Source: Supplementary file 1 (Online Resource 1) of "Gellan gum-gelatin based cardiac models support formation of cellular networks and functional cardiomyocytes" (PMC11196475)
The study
The authors seed human iPSC-derived cardiomyocytes (line UTA.04602.WT, healthy donor) on top of a gellan gum-gelatin hydrogel that already contains human adipose stromal cells (ASC), with or without GFP-expressing human umbilical vein endothelial cells. They examine cell organisation, cardiomyocyte shape and function.

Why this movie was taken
It is part of the description of cardiomyocytes cultured with the other cell types in the gel. Cardiomyocytes are added after 7 days of culture of the embedded cells. The view is a single grey transmitted-light panel with no fluorescent marker, so cell types are not labelled. The paper's video microscopy used 30-60 s recordings at 30 fps, but whether this file follows that is not stated. Unsure: whether endothelial cells are present, the culture day, the time base, the scale, and whether the focal plane is moved through the gel during recording.

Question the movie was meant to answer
Where do the cells lie relative to the surface and depth of the hydrogel, and what shape and movement do they show there?

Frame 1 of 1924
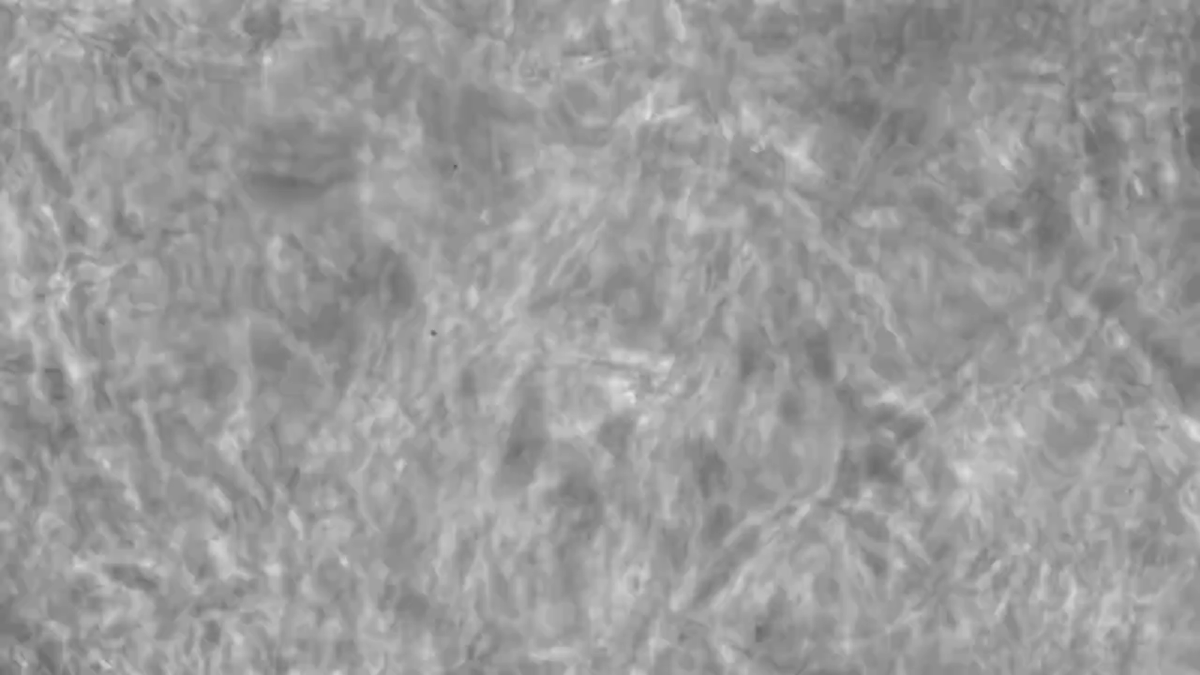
This culture stacks two cell populations in a soft gellan gum-gelatin gel: adipose stromal cells, perhaps with endothelial cells, embedded for a week, and human iPSC-derived cardiomyocytes then seeded on top. Gelatin offers integrin-binding sites, so stromal cells can attach, spread, pull on the polymer and probably lay down their own matrix. Cardiomyocytes fire spontaneously; each action potential admits calcium, triggers further release from the sarcoplasmic reticulum and shortens the sarcomeres, while gap junctions can pass the beat between touching cells. Stromal cells do not normally beat, so rhythmic shortening would be the best clue to which cells are cardiomyocytes, although passive neighbours and gel can be tugged along. The movie asks where cells lie in depth, what shape they take there and which ones move.

At the start, the tissue is already dense and spread: narrow, elongated processes overlap in almost every direction, with local parallel bundles and a longer, thicker strand crossing the right half. Few isolated round cells stand out, which fits a settled network more than freshly seeded cells. The blurred, darker patches probably come from cells or gel above or below focus. Cell identity, depth and beating cannot be judged from this one unlabelled frame.

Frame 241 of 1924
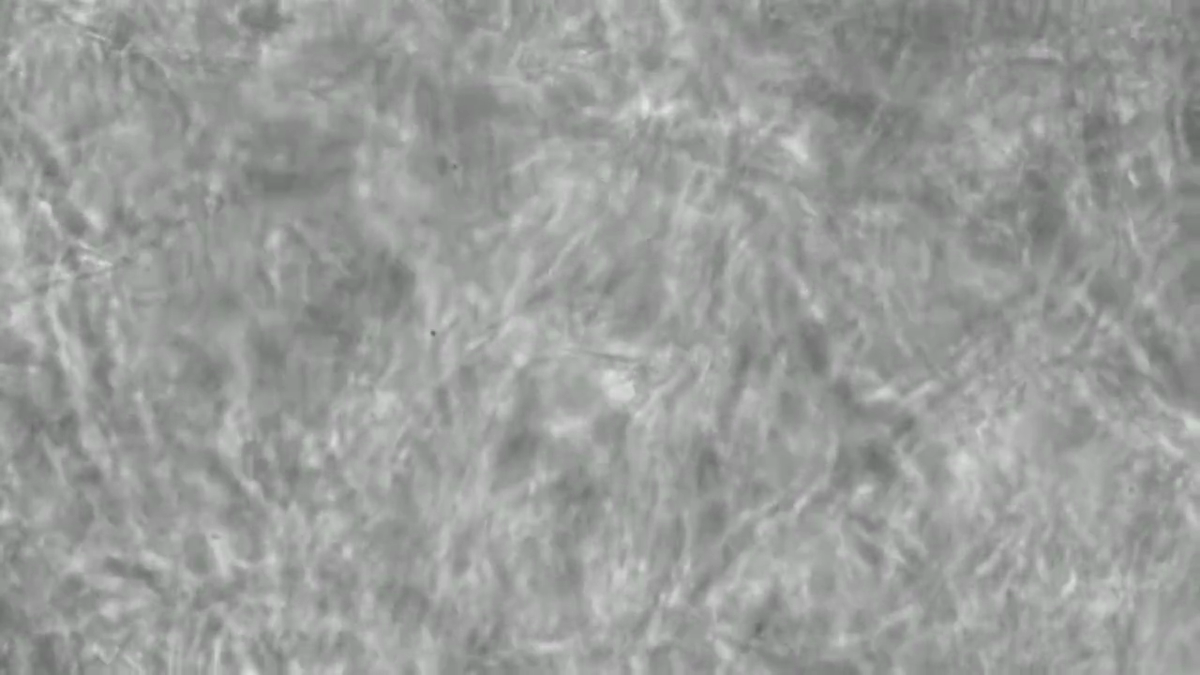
The cardiomyocytes are almost certainly beating and tugging the crowded sheet: six times by frame 241, about every 44 frames, the tissue is pulled one way within 8 to 12 frames, eases back more slowly over about 24, then rests. In isolated cardiomyocytes from the same donor, contraction was likewise quicker than relaxation in single-cell recordings (PMC3984432). If the recording is near 30 fps, this is about 40 beats per minute.

The sheet shifts by about 1% of the field width and returns almost exactly each time, as expected if gel and matrix recoil elastically when sarcomeres relax. Some areas move over twice as far as others, so this is strain within tissue rather than a moving stage. The whole field peaks together at this sampling, which fits electrically coupled cardiomyocytes, or one strong group dragging the rest.

The long, thick strand on the right softens with each pull and sharpens at rest, so tissue probably also moves up or down. Frame 241 catches a relaxation, not a new layer; no lasting change is seen. Which cells contract and which are carried cannot be told.

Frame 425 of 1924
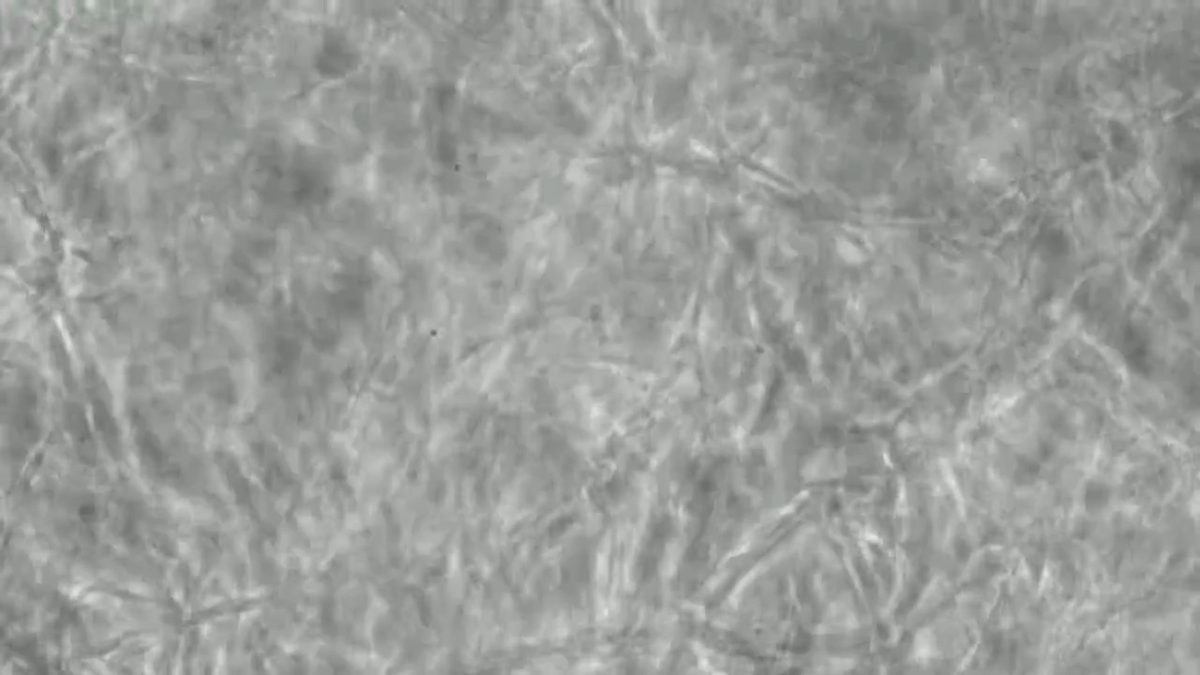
The cardiomyocytes keep the same steady beat while, near the end, the view moves quickly to another layer. Three more pulls, near frames 273, 317 and 361, each displace the sheet by about 1% of the field width and let it return to nearly the same arrangement. The beats stay about 44 frames apart, so neither rate nor reach is changing. Stromal crawling could not reverse like this, and a focus wobble would not repeat with a fast pull and slower return.

A fourth contraction comes near frame 405, and while the tissue is relaxing from it a different set of cells comes into focus in the same place: a long process crosses above centre, a branching junction lies at lower right and a small star-like one at lower left. The tissue does not return to its resting arrangement this time, and the change is far too fast for growth, so focus has probably been moved. This layer has longer, more separate, branched processes, consistent with spread stromal or endothelial cells, though neither is labelled.

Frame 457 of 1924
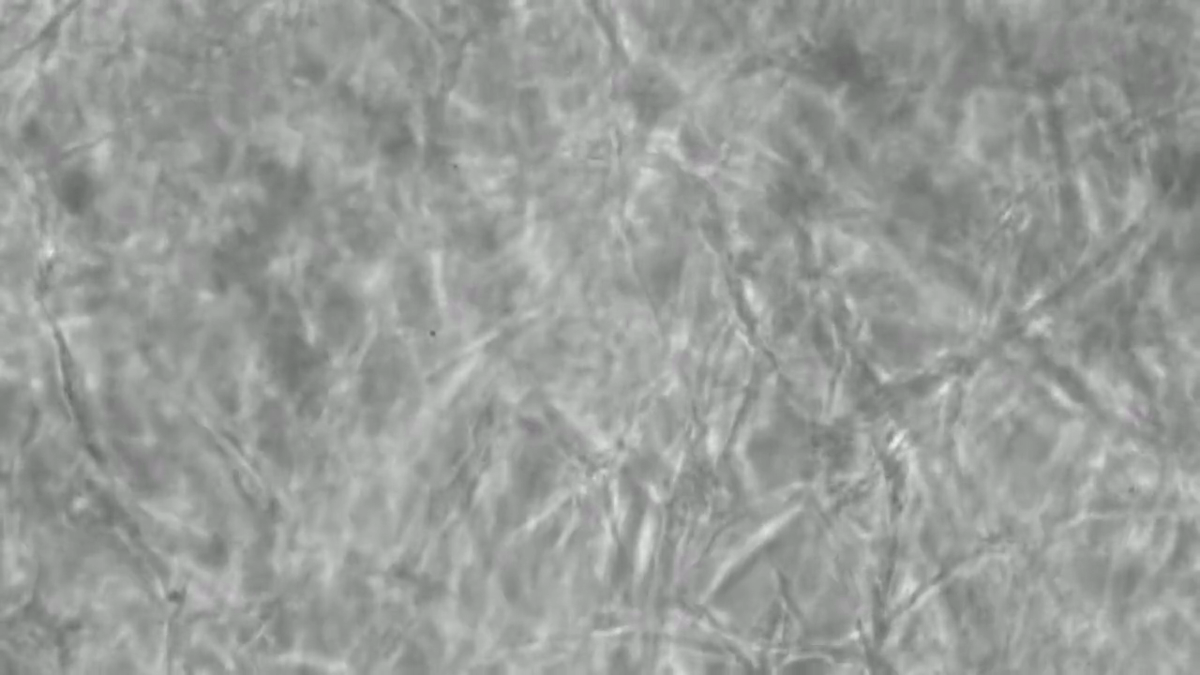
The beat reaches this neighbouring layer too, an interwoven three-dimensional network: between frames 441 and 453 its processes are pulled together in one direction by nearly 1% of the field width, then begin to ease back by frame 457. The motion slows after about frame 452 because the contraction has reached its peak. Long, separate processes are carried along here, so the pull is shared beyond the crowded sheet.

Focus also moves on over the same frames. The long process above centre and the star-like cell at lower left lose their edges. A slender process along the left margin becomes one long, curved line, while a kinked process near the centre and a broad, branched junction to its right come into focus.

The strut at lower right stays recognisable but softens, so it probably spans some depth or tilts. The grainy patch where processes meet beside it could be a cell body, with processes anchored in the gelatin-containing gel or on other cells. Such long, branched shapes fit spread stromal cells, which would be moved passively, though endothelial cells or elongated cardiomyocytes cannot be excluded.

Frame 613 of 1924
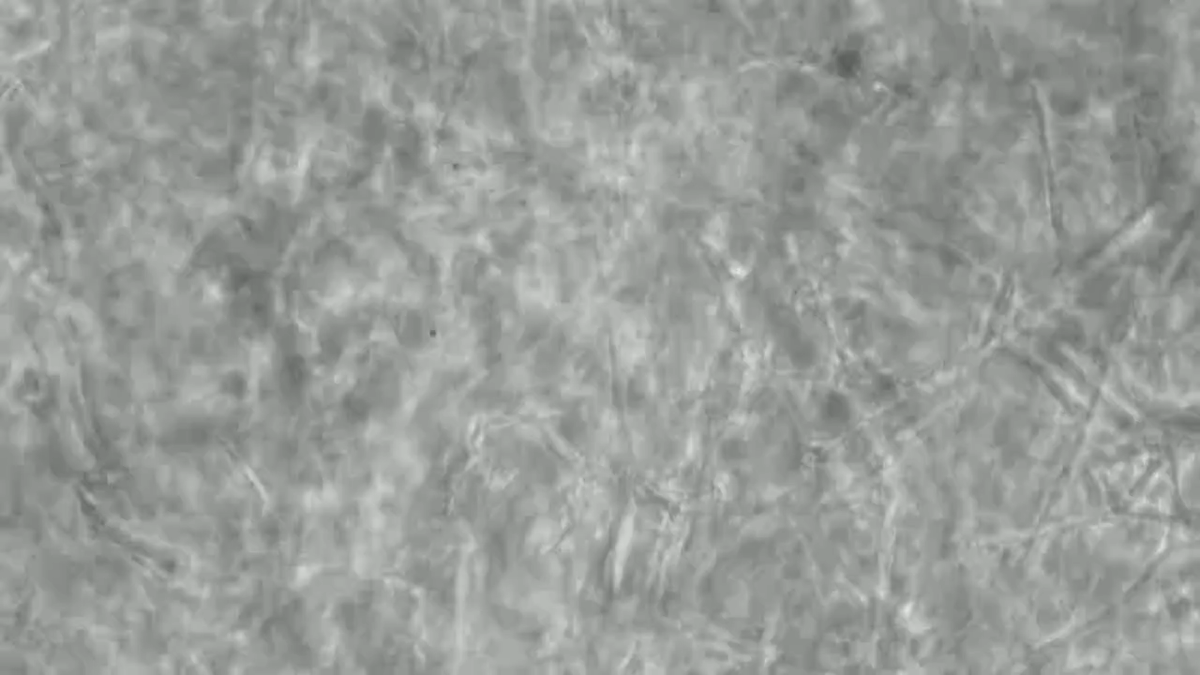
The cardiomyocytes go on pulling this network rhythmically while focus moves slowly to a further layer. Contractions peak near frames 493, 537 and 577, and a fourth is under way at frame 613. Each carries the processes together by about 0.8 to 0.9% of the field width, and the left-margin process and the thick branch on the right broaden and recover with it. The spacing stays at 40 to 44 frames, so the cells keep their rhythm; the pull is a little smaller than in the crowded sheet.

Between beats, layer change shows as a one-way drift, mainly after frame 535. The left process and the thick branch fade, a short process beside the left one sharpens briefly near frame 587, and thin, straight processes crossing at the right margin come into focus by frame 613. Cells in this layer therefore look unevenly spread, with distinct processes mainly on the right. Their straightness may reflect actomyosin tension between attachments to gel or neighbours, as spread stromal cells often show, but identity remains open. No process is seen to contract by itself, so these cells may simply be carried.

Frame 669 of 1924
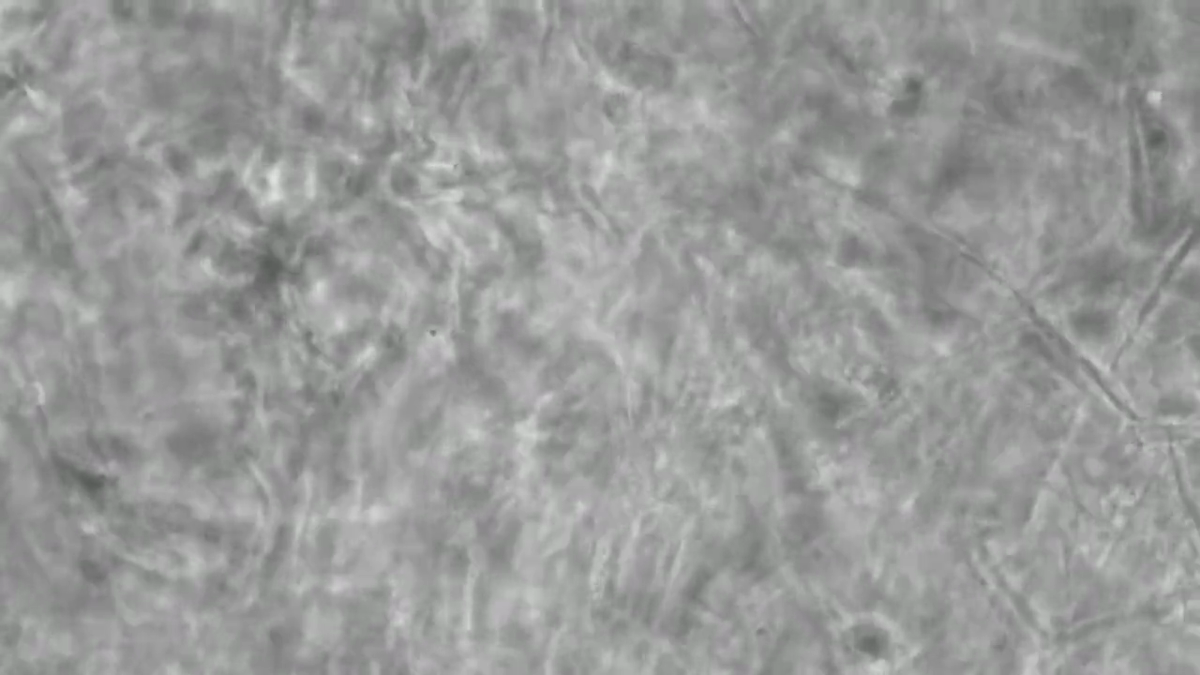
The cells are pulled to and fro by the continuing beat while focus moves on into a layer where the right side has a sparser, more open network. The tissue relaxes from one contraction between about frames 617 and 633, rests, and is pulled again from frame 650 to 660 by some 0.7% of the field width. The sudden steps in the picture are therefore largely beats, laid over a slower change of layer.

Here a long straight process runs obliquely down to a junction near the right margin, where it meets others from above and below; a V-shaped pair lies beneath it. At rest near frames 641 to 649 only its upper part is crisp; the stretch nearest the junction sharpens during the next pull and stays sharp near frame 665. The process probably slopes through the gel, although the pull itself may tilt or lift it.

Straight struts meeting at a node suggest cells under tension, pulling on each other or on shared anchor points. Spread stromal cells could do this, as could endothelial cells if present. A round body with a dark centre emerges at lower centre-right from frame 650; it may be an unspread or dying cell, or a cell body seen end-on.

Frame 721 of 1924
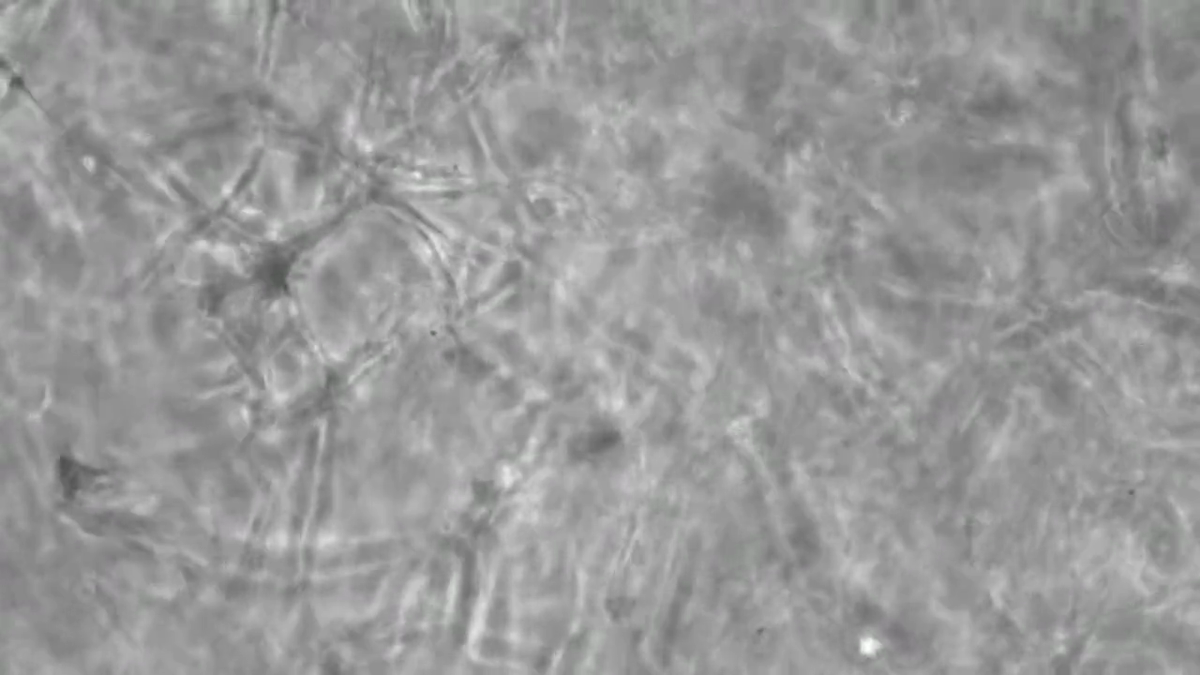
The cells at this depth form a connected mesh on the left, and the beat carries it as one: near frames 697 to 705 the network is pulled by about 0.8% of the field width, and it is easing back by frame 713. Thick cords leave a dark node, arch around a rounded opening and join a second node below it, from which paired straight edges run downward. The upper node was already a blur in the same place at frame 669, and the loop sharpens steadily without closing in, so focus is probably reaching an existing network rather than watching it assemble. The cords keep their connections through the pull, as expected of cells anchored to each other or to the same gel.

Cells pulling on a soft gel and on each other can draw processes into cords around gel-filled gaps. Stromal cells could do this; endothelial cells elsewhere also form such polygonal networks, so shape does not settle identity.

The right-hand struts fade by about frame 695 as a broader band crosses nearby, so the earlier bias toward the right belonged to that depth alone. The round body's dark centre turns into a bright spot by frame 712, as a refractile sphere would through focus, so this need not mean death.

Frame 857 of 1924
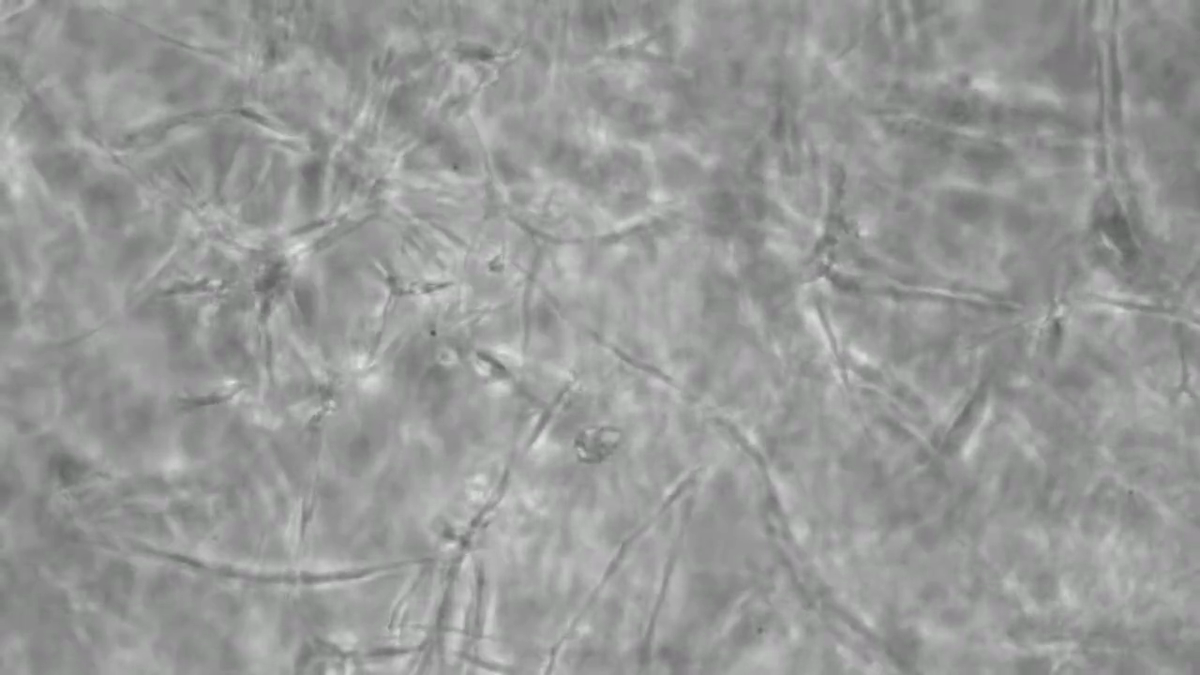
The cells here appear as star-shaped units with long processes that meet or cross their neighbours, and three more beats, near frames 745, 785 and 829, pull them together by about 0.6 to 0.8% of the field width before letting them return. Focus almost holds from about frame 777 to 841, and the movement continues through that hold, so it cannot be put down to refocusing. The whole network shifts with little visible change in its layout, as tissue carried by contraction elsewhere would.

The lower left node sharpens by frame 766, and the paired edges below it merge into one thin process. The arch above fades while a short branched process appears inside the opening. The closed loop in my last note was therefore partly an overlap of different depths, and its "paired" edges were probably one process seen out of focus.

By frame 857 a branched node on the right sends a straight process to a second junction, a long strand runs obliquely from the centre toward the lower right, and a curved cord reaches a lower central node. Such long reach fits stromal cells spread within the gel and tensioning it, though endothelial cells remain possible. The dark central body resolves into a compact, granular one, perhaps a rounded cell or dead remnant.

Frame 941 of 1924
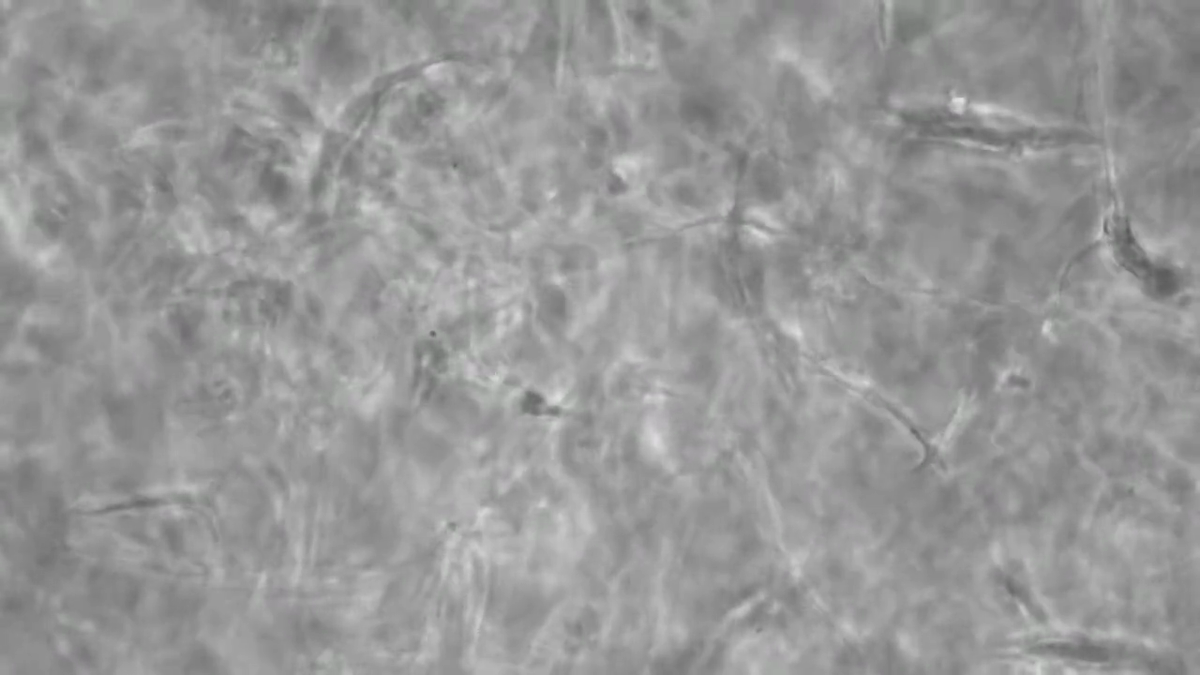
The cells at this depth include thicker, spindle-shaped bodies as well as thin processes, and they still move with the beat as focus travels one way through the gel. Pulls near frames 869 and 917 shift them by about 0.6% of the field width, roughly half the movement of the crowded sheet, and in a different direction from it. A pull that weakens and turns between layers suggests that contraction near the crowded end strains the gel unevenly through its depth.

On the left, the star-shaped units persist until about frame 899, then fade, leaving little but blur. On the right, the branched node dissolves early, while a neighbouring junction, already a dark smudge at frame 857, sharpens by frame 941. These are therefore two junctions at different depths, not one migrating.

At upper right, a blurred band resolves into a broad, tapered body, and another appears near the lower right edge. They are probably spread cell bodies: stromal cells fit, but elongated cardiomyocytes cannot be excluded, since no striations are resolved. The dark body on the long vertical process at far right comes into view progressively further along a curve, as a cell sloping through the gel would, with its process as a tether.

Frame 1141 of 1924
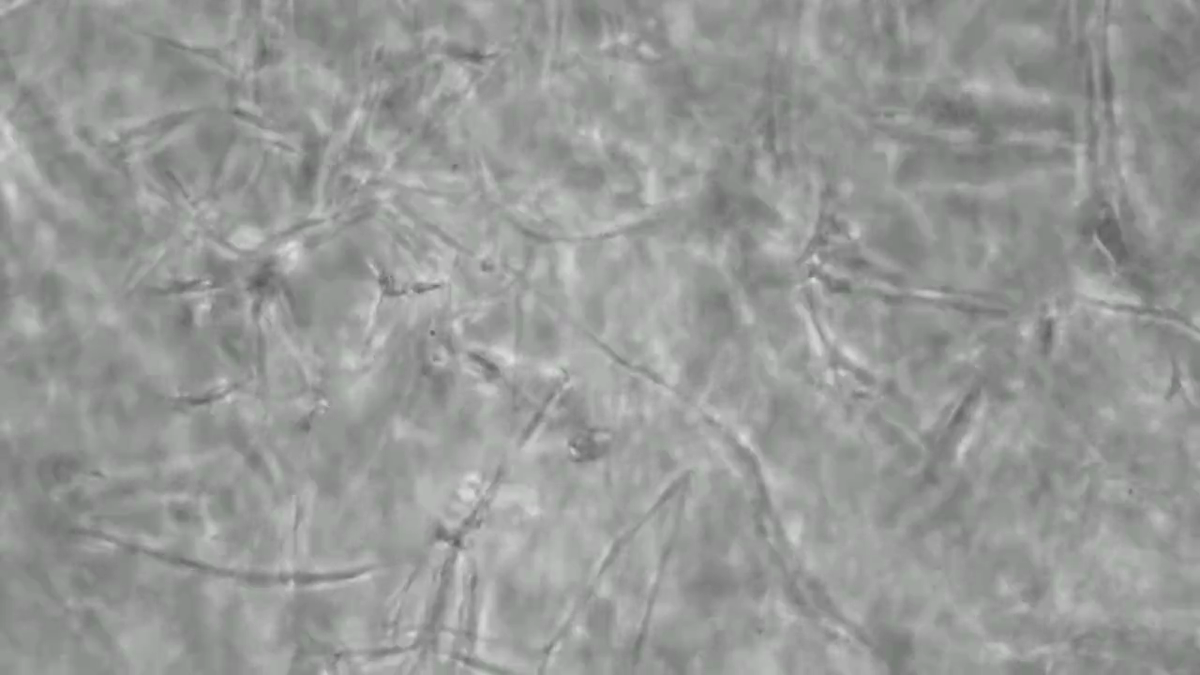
The cells are still tugged by each beat as focus reaches a sparser layer, pauses there, then travels back through the same network. While focus is almost still, near frames 1037 to 1077, the layer is pulled by about 0.5% of the field width near frame 1057 and returns by about 1073. This is the smallest movement so far, under half that of the crowded sheet, so the beat reaches this layer much weakened. Other pulls come near frames 961, 1009, 1099 and 1141.

The spindle bodies and processes thin out by frame 1008, and small, compact, granular round cells resolve among them. A few branched cells persist, so spreading is reduced rather than absent. The round cells could be stromal cells that never spread, dying remnants, or poorly attached cardiomyocytes. They are moved along with the layer, and none is seen to contract by itself.

By frame 1108 the upper-right spindle and the tethered cell at far right return, and by frame 1141 the branched node, its straight link to a second junction and the long oblique strand recover nearly their frame 857 arrangement, faster than they were lost. Such recovery rules out growth or dismantling as the main cause. The far-right cell shows only its far end in the sparse layer, supporting the slope I inferred.

